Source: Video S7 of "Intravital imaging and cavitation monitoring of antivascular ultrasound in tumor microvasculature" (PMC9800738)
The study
The authors expose blood vessels in dorsal skinfold window chambers of living, anaesthetised nude mice to focused ultrasound after injecting microbubbles, and image the vessels while recording acoustic emissions. They compare tumour and normal tissue at 1, 2 and 3 MPa.

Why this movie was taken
It is a time scan of tumour tissue at 1 MPa, the lowest pressure used. Red is 2 MDa TMR-dextran injected into the blood; red blood cells appear as dark voids in it. Green is GFP-tagged human FaDu squamous carcinoma cells. Single two-photon plane, 30-75 µm deep, about 1.09 s per frame, for about 5 min (printed clock 0 to 298.9 s). Definity microbubbles are injected and sonication (about 1 MHz, one 5 ms pulse every 10 s, for 3 min) starts 10 s after injection. Scale bar 100 µm. Any arrows or asterisks were added by the authors.

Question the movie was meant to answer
What, if anything, happens to the vessels and the blood flow in them during and after sonication at this pressure, and when?

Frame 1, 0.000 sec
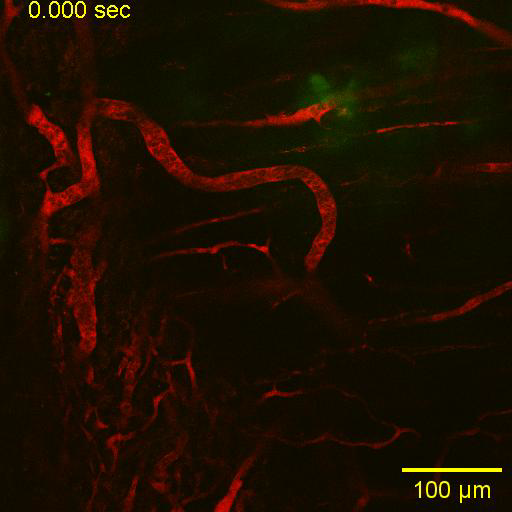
This is a living microvascular bed: endothelial tubes carry plasma and red cells past tissue and FaDu carcinoma cells. The 2 MDa dextran is too large to cross a reasonably intact wall quickly, so it marks the perfused lumen, and the red cells exclude it. Only a small, blurred cluster of GFP-positive tumour cells lies in this plane, beside one vessel. The winding vessels roughly 15-20 µm wide are probably venules or tumour-remodelled vessels. The thin, nearly parallel ones resemble muscle capillaries, while the irregular tangle below the wide vessel suggests angiogenic growth. Vessels that seem to end abruptly are probably leaving the optical section.

Ultrasound will make circulating microbubbles expand and contract, loading the endothelium mechanically. In other work, this can open junctions, trigger constriction, stop flow or rupture walls. Here, leakage would put dextran outside the vessels, constriction would narrow the plasma column, and stasis would leave the red-cell voids fixed or the lumen emptied of plasma.

At clock zero the walls are retaining dextran: vessel edges are mostly crisp and the surrounding tissue is dark. Fine dark mottling in the wider vessels shows they are filled with red cells and plasma, as expected of perfused vessels, but one frame cannot establish flow speed or direction.

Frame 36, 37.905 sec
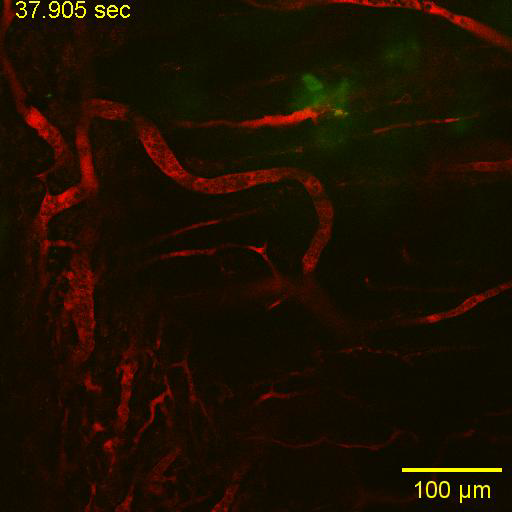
The vessels stay perfused and hold their dextran over these 38 seconds. In the winding vessel, the pattern of red-cell voids differs from one moment to the next, and a small cell-poor pocket of plasma appears at about 6.5 seconds and is gone by 13. Red cells are therefore still being carried along: packed, arrested cells would keep a fixed pattern, and here no void can be followed even from one frame to the next, so the cells move too fast for this frame rate to give a speed or direction.

The lumen keeps its width of roughly 15-20 µm, so there is no sign of constriction, and no cloud of dextran builds up outside the walls. Some fine vessels of the lower tangle sharpen while neighbouring ones fade, as the tissue slides a few micrometres. Tissue shift through the thin optical section explains this better than capillaries opening or closing.

Pulses are not marked, but sonication was set to start 10 seconds after injection, and in the study's other movies vessels first react soon after 10 seconds on the same clock. Most of this interval therefore probably includes the first pulses, without a visible vascular response.

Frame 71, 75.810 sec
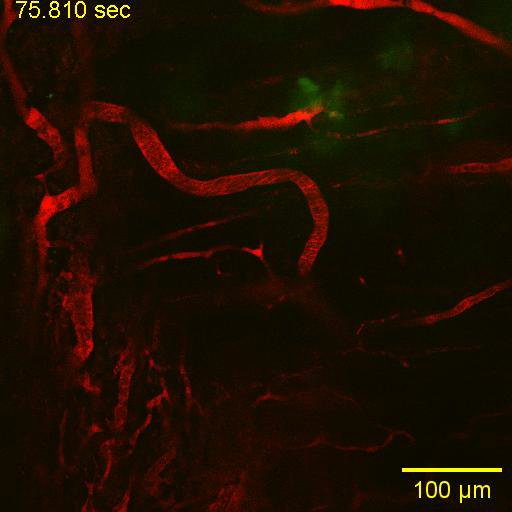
Red-cell flow in the winding vessel appears to speed up, while its wall still holds its dextran. At 38 seconds the voids were mostly rounded and grainy; from about 45-50 seconds they become fine slanting streaks along the horizontal stretch and the bend, and stay so to 75.8. Because the plane is scanned line by line, faster cells are drawn out into streaks, so this points to quicker transit, though not to a measurable speed. It argues against stasis there.

The lumen stays the same width, so local dilation need not explain it; a change in upstream resistance or driving pressure is more likely, though a change in the depth at which the vessel is cut could also alter the voids, and a link to ultrasound is unproven.

From just over a minute, a faint diffuse dextran haze appears between the fine lower vessels, where the tissue had been dark, while tissue elsewhere stays dark. It could be early leakage of dextran or a new, dextran-containing layer entering the plane. The thin capillary beside the tumour cells also shows a longer continuous course, but the tissue has slid several micrometres, so it has probably entered the plane rather than newly opened.

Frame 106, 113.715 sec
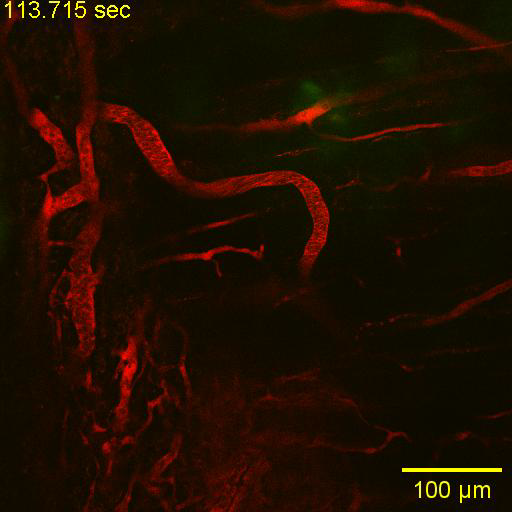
The vessels stay perfused through this interval, but dextran signal in the tissue among the lower vessels keeps growing. The haze, faint at 76 seconds, roughly doubles above its earlier dark background by 114 and spreads along the lower vessels. It contains dark streaks and comes with other signs of tissue moving in depth, so a new layer entering the plane is plausible; slow leakage through those small, irregular vessels cannot be excluded.

Red cells in the winding vessel still form slanting streaks, so the flow inferred earlier continues without clear further acceleration. The wide, irregular vessel is slower: for about ten seconds near 80 seconds its plasma pockets and voids nearly hold their places, creeping by only a micrometre or two per second, before changing from frame to frame again. This looks like a brief, reversible slowing. Pulsing is probably under way, but nothing ties the slowing to a pulse.

That wide vessel appears to extend upward until it joins the branch point above, the capillary beside the tumour cells becomes continuous by about 95 seconds, and a blurred, wider vessel appears behind those cells as they dim. Such simultaneous changes at separate sites fit tissue movement better than recruitment or sprouting, which takes far longer. No vessel clearly constricts or ruptures.

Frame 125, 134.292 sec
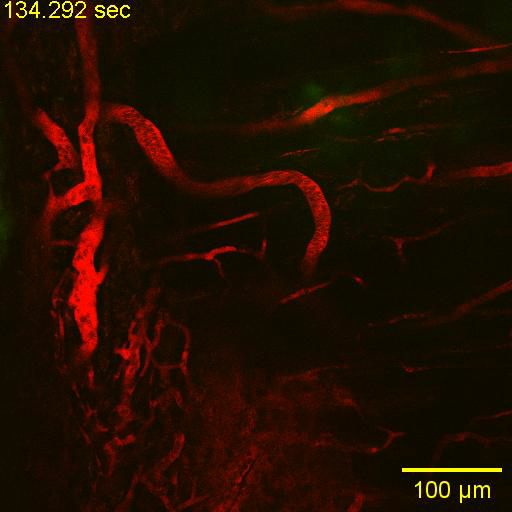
The wide, irregular vessel and the branch feeding or draining it are losing red cells and filling with plasma, the first convincing change in red-cell content here. From about 117 to 128 seconds, the dense mottling gives way to bright dextran with scattered rounded voids, and this is still so at 134. The winding vessel stays packed with fine voids, so a change in dye level or detection across the whole field cannot explain it.

Red cells are probably being diverted at an upstream branch, or slowing and clumping so that plasma separates from them. The rounded voids fit slow transit, but they take a new arrangement from one frame to the next, so the blood is not arrested. Microbubble-driven constriction upstream is plausible, though none is visible and pulse timing is not shown.

No dextran cloud forms beside this vessel, while the haze among the small lower vessels goes on brightening steadily, without steps. The tissue is still shifting in depth: the vessel behind the tumour cells lengthens while the nearby capillary breaks up. This may exaggerate the plasma brightening, because a plane passing closer to a cell-poor layer would also show fewer voids.

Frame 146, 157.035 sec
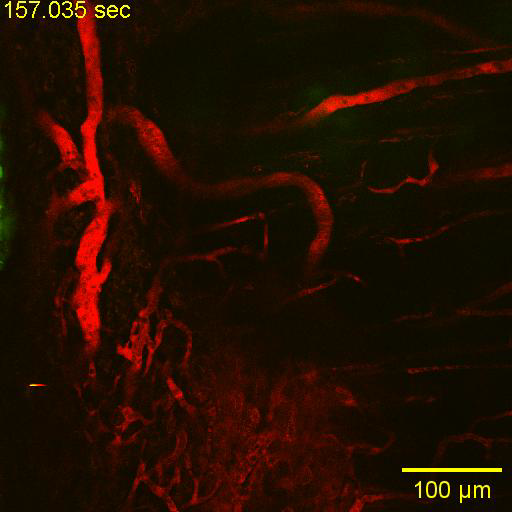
The wide, irregular vessel is carrying a fluctuating mix of red cells and plasma rather than steadily losing its cells. Rounded voids crowd back along it and its feeding or draining branch from about 138 to 154 seconds, in changing arrangements, then thin out again by 157, when dextran is nearly continuous. Cells are still being delivered, so complete arrest is unlikely, and uneven red-cell partitioning at a branch or slow, intermittent flow would explain the swings. A link to individual pulses cannot be read from this.

The winding vessel shows clear slanting streaks near 142 seconds, then dims and loses its texture, while the vessel behind the tumour cells sharpens to reveal scattered voids and other GFP-positive cells come into view. Continued tissue movement in depth explains these opposite changes better than slowing or recruitment.

Neither main vessel narrows. The lower haze brightens by nearly half and now resolves partly into fine, rounded outlines, probably small vessels or dextran-bordered cells. That it resolves into structure favours a new layer entering the plane, though dextran seeping between cells remains possible.

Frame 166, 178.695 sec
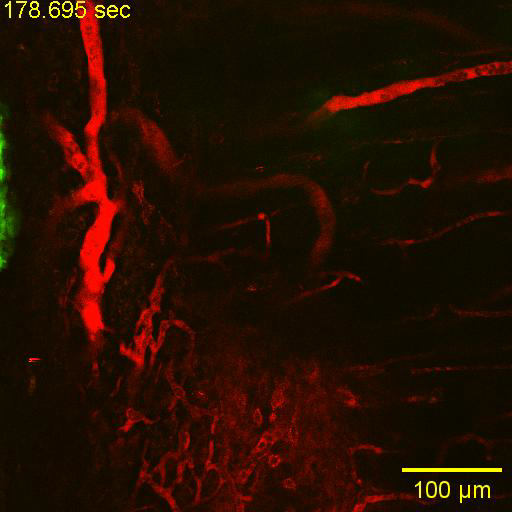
The wide, irregular vessel again fills with almost cell-free plasma, and this time it stays that way to the end of the interval. Scattered round voids are still present to about 165 seconds, few remain by 168, and its dextran is nearly uniform through 178.7. The adjoining upper branch keeps large, rounded voids, so red cells still reach the junction, but few appear in the lumen beyond it. Plasma skimming at the branch, or slow flow that lets red cells settle out of the imaged layer, could explain this; without visible voids, slowing or arrest cannot be tested there.

The vessel behind the tumour cells gives a clearer reading. There single voids can be followed for many seconds, moving away from the tumour cells at only about 1-2 µm per second. This blood is creeping, close to a standstill, although still perfusing; how fast it flowed before it entered the plane is unknown.

The tissue is still moving in depth: the winding vessel fades while tumour cells at the margin brighten. A plane entering the cell-poor layer near the wall of the wide vessel could add to its loss of voids, and near-saturated dextran could hide more. Neither vessel narrows, and no new dextran cloud surrounds them. In the lower haze, rounded outlines sharpen, suggesting capillary loops or dextran-bordered cells; a small leak remains possible.

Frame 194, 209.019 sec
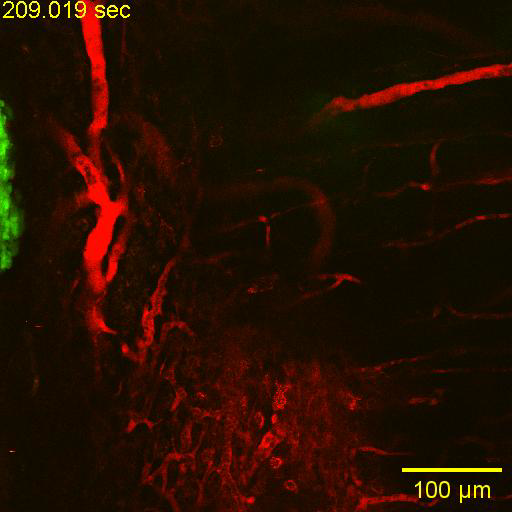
The vessels stay perfused, but blood in one of them is still creeping. In the vessel behind the tumour cells, a single void can be followed from about 180 to 209 seconds, moving away from the tumour cells at roughly 1 µm per second. Red cells also keep rearranging in the branch joining the wide, irregular vessel. Beyond that junction, plasma still dominates: a few small voids appear between about 184 and 194 seconds, then the upper lumen is nearly uniform again, so flow cannot be judged there. From about 197 seconds, however, dark cells gather at the wide vessel's lower end.

That lower end fades and tapers from about 194 seconds. Constriction is possible, but the segment blurs as the slender vessel alongside lengthens and tumour cells brighten, so tissue drifting in depth fits better. The middle keeps its width of about 25 µm.

In the lower tangle, ring-like outlines about 10 µm across sharpen within a persistent haze, whose rise is now slowing. They may be capillary loops or cells that have taken up dextran; slow leakage remains unresolved. If the clock started at injection, pulsing would end near 190 seconds, with no abrupt flow change there.

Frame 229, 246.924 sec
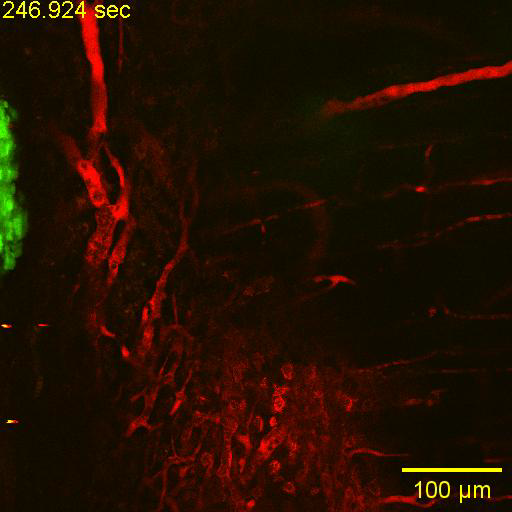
Red cells enter the wide vessel from its lower end and travel up toward the junction, refilling it, so its plasma-rich state was temporary. Rounded voids appear at the lower end of the visible lumen by about 215 seconds and reach the junction by 222-227. The same cells can be followed from frame to frame, moving toward the junction at about 4-6 µm per second while neighbouring tissue stays still. They then crowd until only a thin plasma meshwork separates them, and their advance slows to about 2-3 µm per second by 240-247. This is real but very slow flow; a drifting plane would not carry individual cells along the lumen.

The adjoining branch keeps a few voids in abundant plasma, with a sharp border against the packed cells. Two streams, one plasma-rich and one cell-rich, probably meet at this junction, and which one fills the lumen would depend on small pressure differences between connected vessels.

Near the junction the wide vessel's dextran column tapers from about 26 to 21 µm, while farther down it keeps about 24. Mild narrowing is possible, but the slender vessel nearby is still lengthening into the plane, so a different cut through the lumen is at least as likely. No dextran cloud forms around it. More ring-like outlines sharpen in the lower haze, which has stopped brightening. If the clock started at injection, this refilling follows the end of pulsing, but that does not establish cause.

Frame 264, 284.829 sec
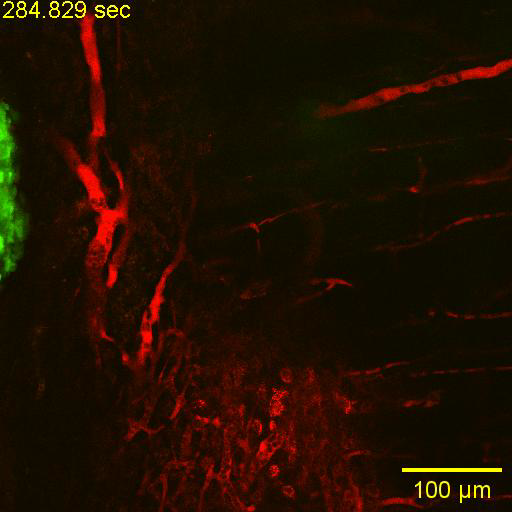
Flow in the wide vessel slows, stops and reverses. The packed red cells, which had been advancing toward the junction, come almost to rest at about 250-255 seconds and then back away from it together at about 1.4 µm per second, holding that pace to 285. Plasma follows them in from the junction, so the cell-plasma border moves some 30 µm down the lumen. Still tissue beside the vessel does not shift, so this is a change in flow direction, not drift.

Blood elsewhere is sluggish too. In the vessel behind the tumour cells, a train of voids moves off at 2-3 µm per second near 260 seconds and slows to about 0.5 by 283. In the slender vessel below, cells that were too fast to follow become trackable from about 275 seconds, heading into the lower tangle at about 2 µm per second. Slowing in several vessels suggests falling driving pressure or a change in resistance outside the field, which could tip a nearly balanced connecting vessel into reverse. In chick membrane vessels, flow reversals at 1 MPa were mostly transient and tied to bubble activation (PMC10945333); here the reversal comes about a minute after the presumed end of pulsing, so a direct bubble effect is unlikely.

The upper part of the wide vessel stays slightly narrower than before. The lower haze begins to dim, and several ring-like outlines become granular, favouring cells holding dextran in vesicles, perhaps macrophages.

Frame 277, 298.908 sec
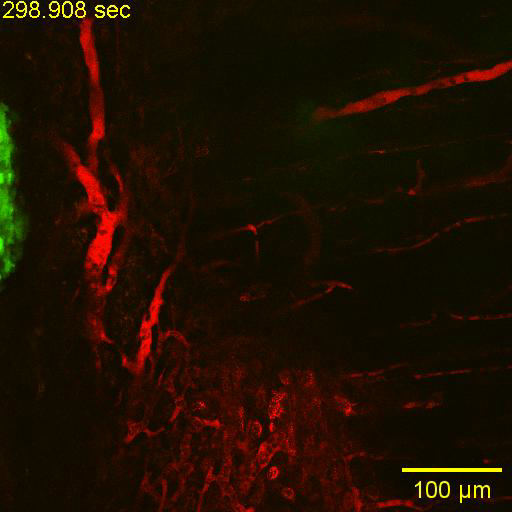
The vessels end the recording perfused but with very slow blood, and the wide vessel is still flowing in reverse. Its red cells keep moving away from the junction at about 1.4 µm per second as plasma replaces them, and in the last two or three seconds red cells from a clump at the mouth of the adjoining branch appear just beyond the junction. The reversal has therefore lasted about 45 seconds without recovering. Meanwhile the short side vessel beside it, nearly cell-free at 285, gains dark voids from about 292, so cells are probably passing between connected lumens.

In the vessel behind the tumour cells, the voids now creep at only about 0.5 µm per second and almost keep their pattern, which is close to arrest. The slender vessel's cells still move toward the lower tangle, at about 2 µm per second or less. No wall ruptures, and no new dextran cloud forms; the lower haze continues to dim, which fits a layer leaving the plane better than fresh leakage.

If the clock started at injection, pulsing ended nearly two minutes ago. At 1 MPa, this plane shows no rupture or complete shutdown but a late, sustained slowing with reversed flow in one vessel. Delayed vascular effects of the ultrasound, systemic changes in the anaesthetised animal and the tumour bed's own instability could each produce this.

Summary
Endothelial tubes carry plasma and red cells past FaDu tumour cells and what look like muscle capillaries. The 2 MDa dextran stays in the plasma while the wall is intact. At 0 s the larger vessels are perfused and sharply bounded. Red-cell voids in the winding vessel become slanting streaks from about 45-50 s and remain so at 114 s, suggesting quicker transit. In the wide, irregular vessel, blood slows briefly near 80 s, then cells and plasma alternate: fewer cells at 128-134 s and nearly cell-free from 157 to 209 s. From about 215 s red cells enter from its lower end and move toward the junction at 4-6 µm per second, slow, stop at about 250-255 s, and then move back the other way at about 1.4 µm per second until the end. The vessel behind the tumour cells carries cells at only 1-3 µm per second whenever they can be followed, falling to about 0.5 by 283-299 s.

Throughout, the tissue drifts in depth. The winding vessel fades away and tumour cells enter at the margin. Dextran haze, absent among the lower vessels at first, begins just after 60 s, grows to about 230 s and then dims. It resolves into rounded, granular outlines.

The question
At this pressure the movie shows no rupture and no complete shutdown, but blood flow does change. The clearest change is late: flow in the wide vessel reverses at about 250-255 s, while cells slow in the vessel behind the tumour cells and in the slender vessel. Compare 222, 247, 264 and 299 s. Sonication was set to run from 10 to 190 s after injection, and the study's other movies react soon after 10 s on the same clock, so the reversal comes about a minute after the last pulse. The authors' caption also reports altered flow direction toward the end, with slight deformation; here the wide vessel tapers from about 26 to 20 µm near the junction after 210 s, which drift in depth could also produce. No change keeps a ten-second rhythm. The lower haze rises during sonication, but it falls again as the marginal tumour cells dim, which favours a layer passing through the plane over leakage. The winding vessel leaves the plane, so its late flow is unknown. Without an unsonicated control, no change can be assigned to ultrasound.

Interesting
Flow reverses in one vessel without visible rupture (247, 264, 299 s). The reversal itself is clear. A connecting vessel between two nearly balanced pressures could be tipped by slowing elsewhere, and either a delayed vascular response or spontaneous instability could do it: in untreated mouse tumours, red-cell flux often changes twofold or more, over minutes (PMC2033835). Tracking cells in upstream and downstream vessels, with and without microbubbles and pulses, would separate these.

Blood in the vessel behind the tumour cells creeps at about 1 µm per second (178, 209 s) and nearly halts by 299 s. Oxygen delivery to nearby tumour cells could be poor while the vessel still looks perfused. Its earlier speed is unknown because it entered the plane late. Line scans before, during and after sonication would show whether it was already slow.

Rounded, granular dextran-positive outlines appear in the lower tissue (247, 299 s). They may be macrophages holding dextran taken up before the movie, or cells bordered by leaked dextran. I moderately favour uptake. A macrophage reporter and z-stacks before and after sonication would separate uptake, leakage and drift.

